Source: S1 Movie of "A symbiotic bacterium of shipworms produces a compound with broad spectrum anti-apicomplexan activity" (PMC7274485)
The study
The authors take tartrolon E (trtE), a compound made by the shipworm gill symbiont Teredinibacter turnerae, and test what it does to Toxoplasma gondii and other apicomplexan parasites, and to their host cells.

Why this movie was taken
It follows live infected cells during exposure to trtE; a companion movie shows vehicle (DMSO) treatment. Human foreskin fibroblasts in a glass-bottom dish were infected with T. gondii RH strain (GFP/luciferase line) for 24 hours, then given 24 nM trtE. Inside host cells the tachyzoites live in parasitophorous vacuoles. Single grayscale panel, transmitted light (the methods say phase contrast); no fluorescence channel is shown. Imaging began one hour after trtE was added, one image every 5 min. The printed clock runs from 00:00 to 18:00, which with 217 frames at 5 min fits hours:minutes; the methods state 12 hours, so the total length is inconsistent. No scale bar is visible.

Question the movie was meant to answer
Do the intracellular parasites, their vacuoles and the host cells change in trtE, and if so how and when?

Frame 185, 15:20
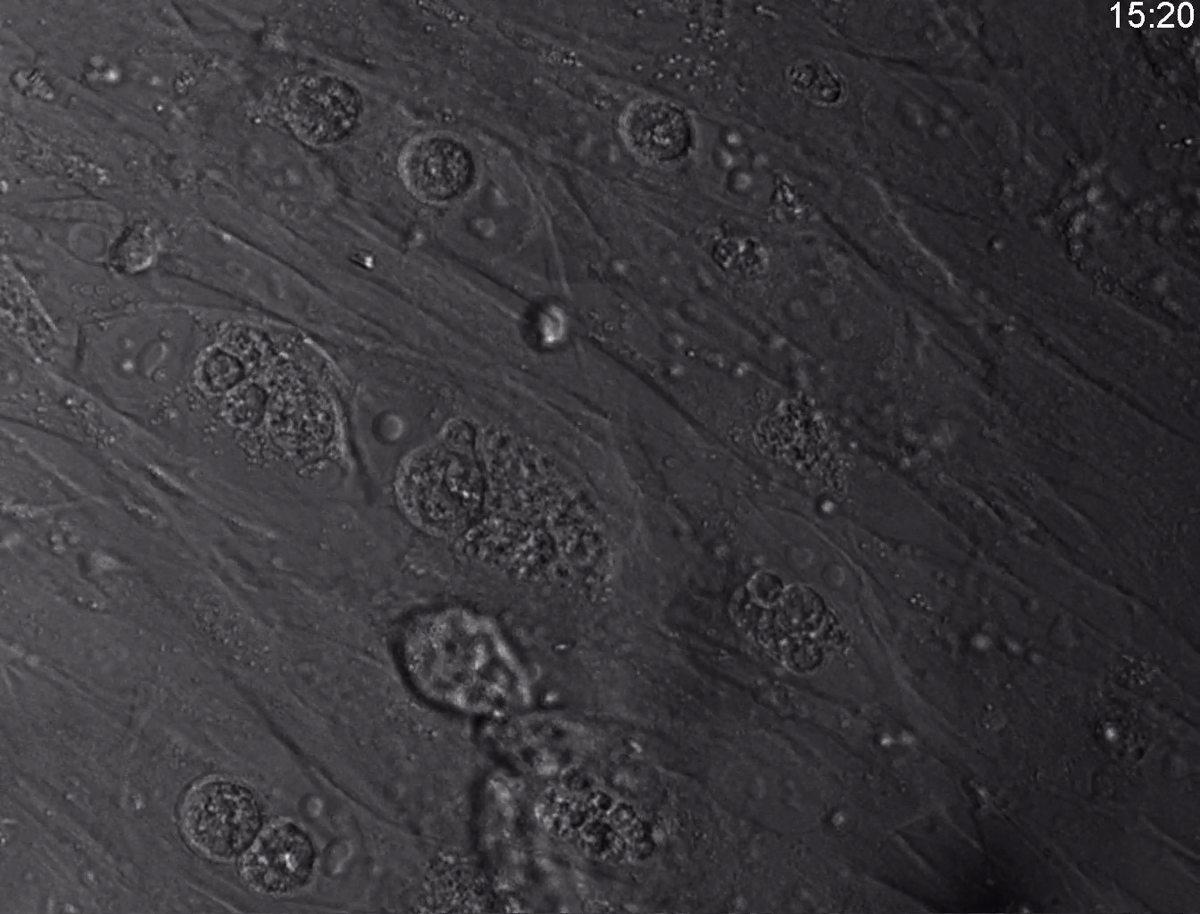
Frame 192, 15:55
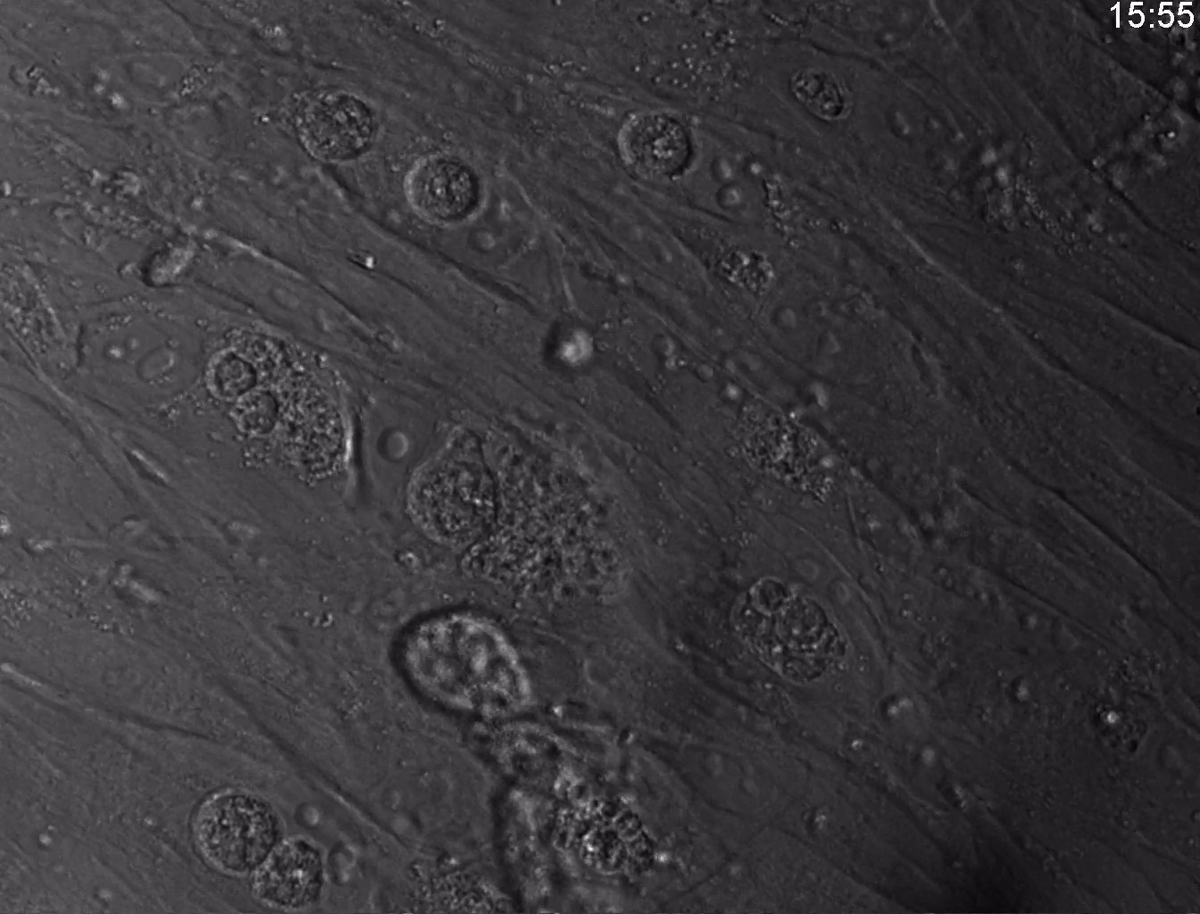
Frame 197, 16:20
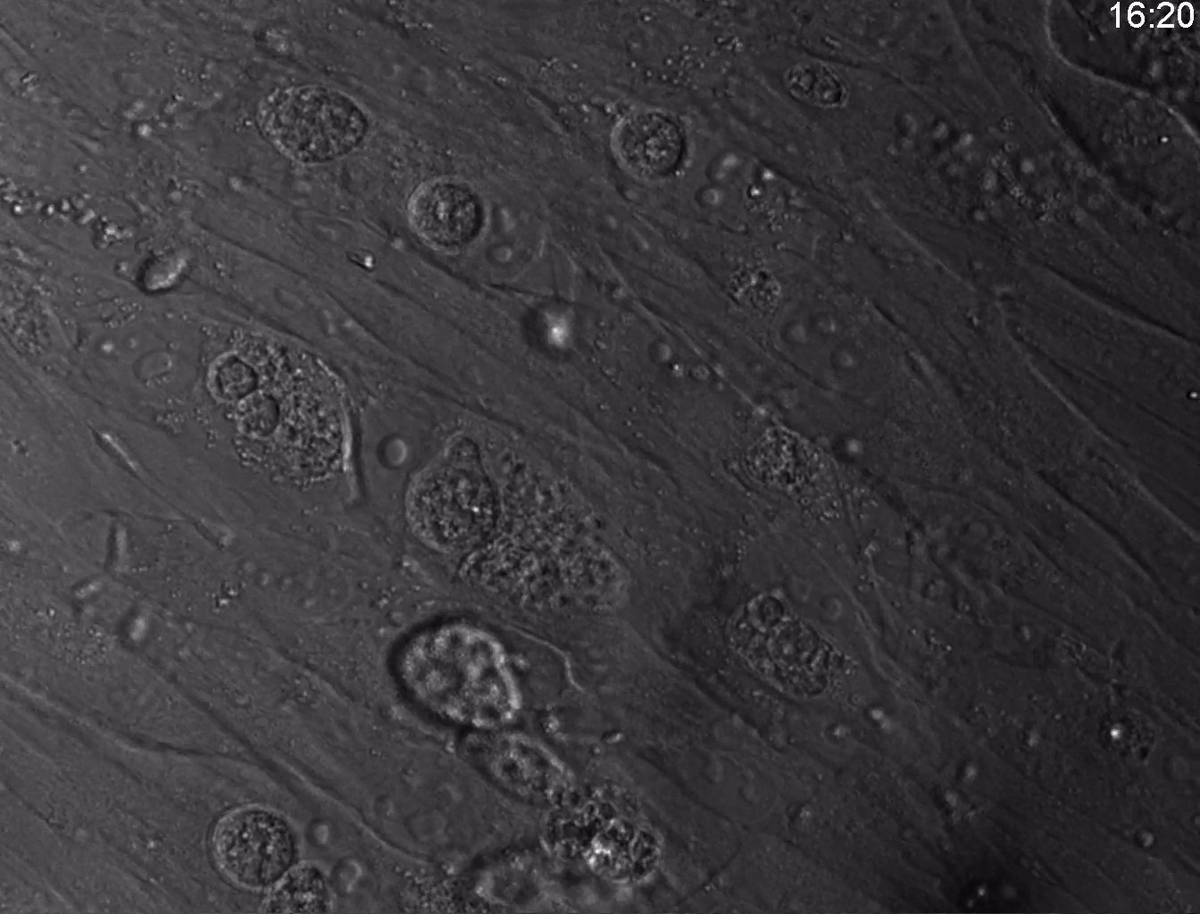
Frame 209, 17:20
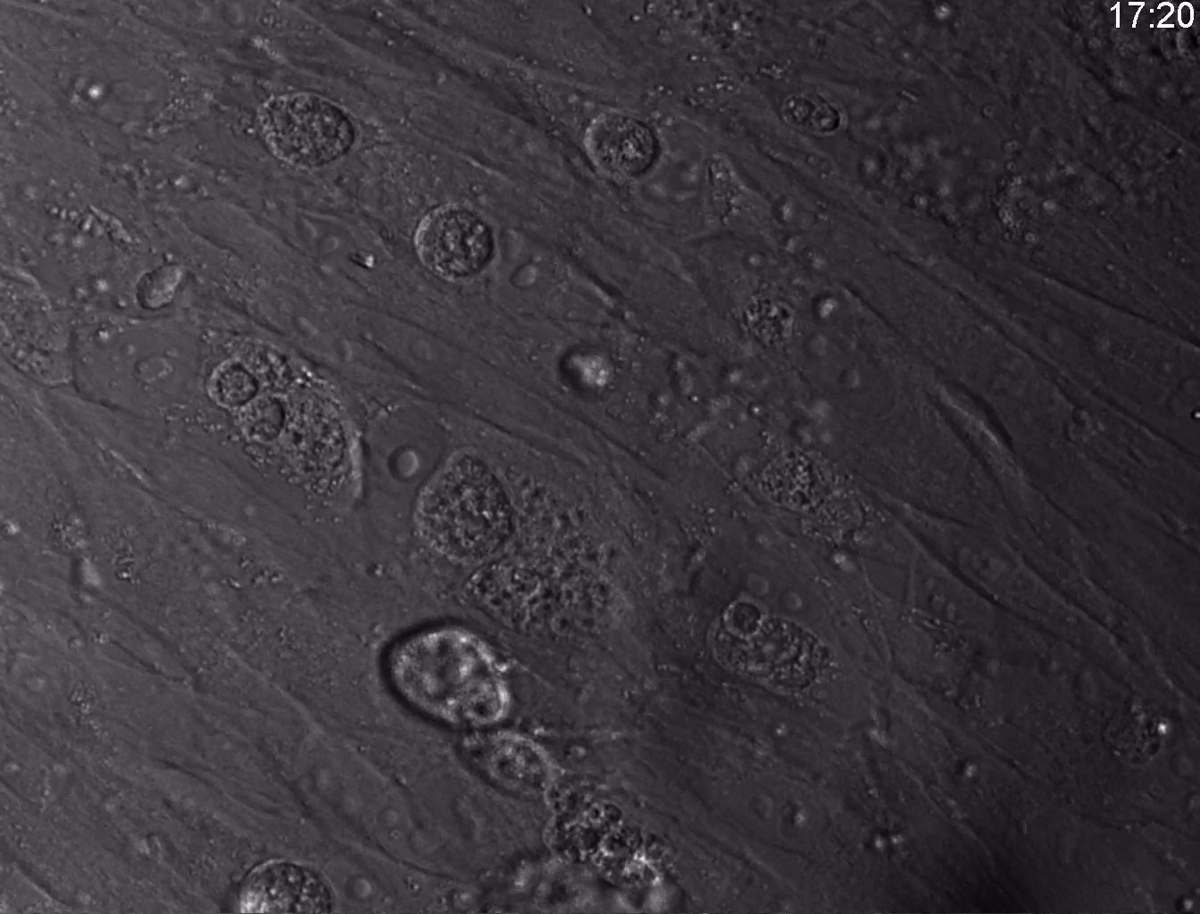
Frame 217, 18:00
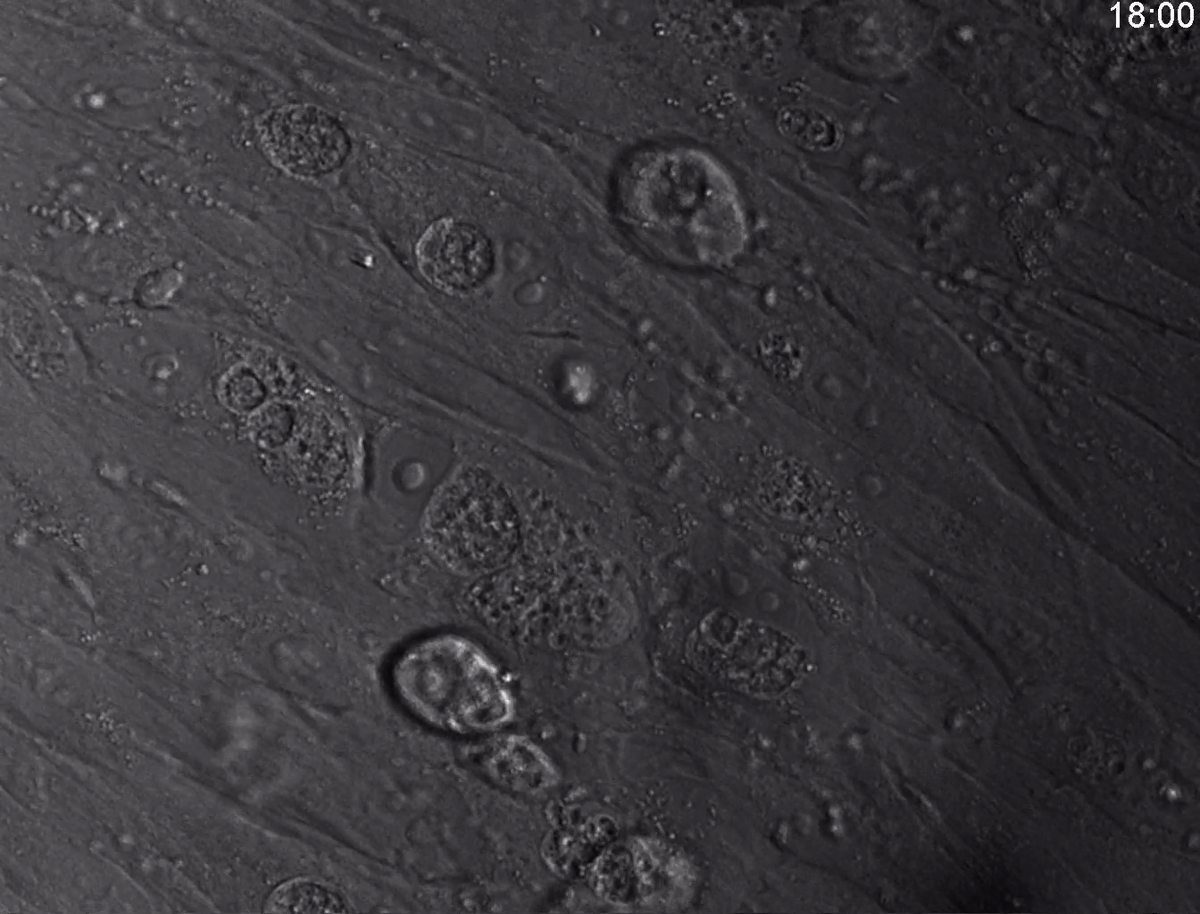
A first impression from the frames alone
An infected host rounds up with its degenerated vacuole inside, possibly entering mitosis after its parasites fail. Seen: a flat infected fibroblast that has been stable all movie becomes a thick refractile oval in the last few frames, with its vacuole still inside. A vacuole-free fibroblast rounded over a similarly short time before cleaving around 11:15-11:20. Established: T. gondii is reported to push host fibroblasts into S phase while impairing their progress through G2/M. Inference: if this is mitosis, disabling the parasites with trtE may have released a parasite-imposed cell-cycle block. Delayed host death and reversible contraction remain equally open, because the movie ends before a furrow or collapse appears.

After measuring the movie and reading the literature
Infected fibroblast probably begins division with degenerate vacuole
One of about 13 Toxoplasma-infected fibroblast sites in the drug-treated film loses its nucleoli and then balls up as dividing cells do, but the film stops before it splits and one cell cannot show that disabling the parasites released it to divide.

First, what could not be tested: whether the cell divides (the film ends), whether its chromosomes condense (no marker), and whether disabling the parasites caused anything (no adequate infected vehicle group, no second drug). The claim concerns one host, at 1 of about 13 vacuole-bearing sites in this field.

The rounding is real. The host of the right-hand upper vacuole can be followed back nearly to the start, with a flat nucleus holding two clear nucleoli. At about 17:05-17:10 the nucleoli change shape, then become faint, and by 17:35 they are gone, while those of two infected neighbours stay sharp to the end. Only then does the cell draw in: its dark halo grows from about 1500 to 4312 px in five frames, while an unrelated patch does not change. The vacuole stays inside. An automatic nucleolar signal agrees but is not specific: it dipped as low at frame 165 with nucleoli present.

Nucleolar loss followed by rapid rounding is how a fibroblast enters mitosis. A vehicle-treated cell in the companion movie does the same and then splits: nucleolus lost at about frame 191, rounding from 192-193, furrow at 198-199. Two vacuole-free cells in the trtE movie also complete division. Against this, at least two infected hosts in the trtE field collapse or detach without dividing, though around bulging vacuoles and without the same look, and I see no metaphase plate in the target. I put mitotic entry at about 85%, as an inference.

That disabling the parasites lifted a block is possible but unsupported. Dividing cells without vacuoles are common: at least six in vehicle, and two complete plus one starting in trtE. The vehicle movie has too few infected hosts for a rate, with one unresolved candidate. The premise is disputed: one group found infected HFFs stuck in S phase and saw none in mitosis, while another counted more mitotic cells in infected HFF monolayers. The latter, PMC10996137, is the nearest known result; what is left as new is a live record, in one cell, under an antiparasitic compound with a degenerated vacuole.

I found no mention of host division in the source text passages, Figs 1-2 or supplement captions examined; the S7 image could not be opened. The useful test is a count of mitotic entry and cytokinesis in infected hosts under trtE, vehicle and an unrelated parasiticide, with a histone marker, beyond 18 h.

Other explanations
1. Release from a parasite-imposed block when the parasites fail: about 10%. For: HFFs infected with live parasites are reported blocked in S phase, with no mitotic infected nuclei seen; the event comes about 18.5 h after drug, long enough for S and G2. Against: 1 of about 13 sites only, with no such event at the others in 18 h; another group reports raised mitosis in infected HFF monolayers; no vehicle rate or second drug.
2. Delayed host death: about 9%. For: at least two infected hosts in the field collapse or detach, so this base rate is higher than for infected mitosis. Against: nucleolar loss precedes rounding, no blebbing, speed matches division.
3. Reversible contraction or pulling by a neighbour: about 4%. Against: does not explain nucleolar loss.
4. Focus change or floating cell: under 1%. Against: neighbours stay sharp and the flat cell can be followed into the round one.
5. Drug action on the host cycle: about 5%. The paper cites related boromycin as abrogating the G2 checkpoint in DNA-damaged cancer cells. Against: host toxic concentration is 7.9 uM against 24 nM used, and cells divide in DMSO too.

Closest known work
Nearest: PMC10996137 (opened, passages): 24 h after T. gondii infection, HFF monolayers have a raised proportion of mitotic cells, with aberrant mitoses and failed cytokinesis. Same: infected HFF culture entering mitosis. Differs: fixed cells, live parasites, no drug. Left as new: only a live record, in one cell, of probable mitotic entry with a degenerated vacuole under an antiparasitic compound.
PMC9241542 (opened, passages): infected HFFs start S-phase transition but fail to replicate DNA, and no mitotic infected nuclei were seen; says most earlier reports conclude G2/M arrest. No rescue by killing in the passages read.
PMC6715697 (opened, passages): infected bovine endothelial cells, live imaging, G2/M accumulation, missegregation, cytokinesis failure. Differs: cell type, no drug.
PMC10915083 and PMC11649780 (abstracts only): host-cycle arrest.
A search for parasite killing restoring the host cycle returned nothing on point; one search is not proof of absence.

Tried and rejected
Measurements against or of no use: the nucleolar signal dipped equally at frame 165 without nucleolar loss, and rose again at 213 through contamination; no metaphase plate could be seen at 215-217; about 12 of 13 infected sites show no such event; at least two infected hosts collapse or detach without dividing. A halo box for the slow-rounding host was dominated by neighbouring vacuoles (4815-6674 px throughout), so that control is visual. The automated event search (a check returned no output) was dominated by debris, edges and egressing parasites, so divisions were counted by eye and may be under-counted. A possible infected division in DMSO (frames 79-87) could not be resolved; if real, it would weaken the release idea. A rounded cell at lower right in trtE frames 50-64 was already round on entering and was not scored.

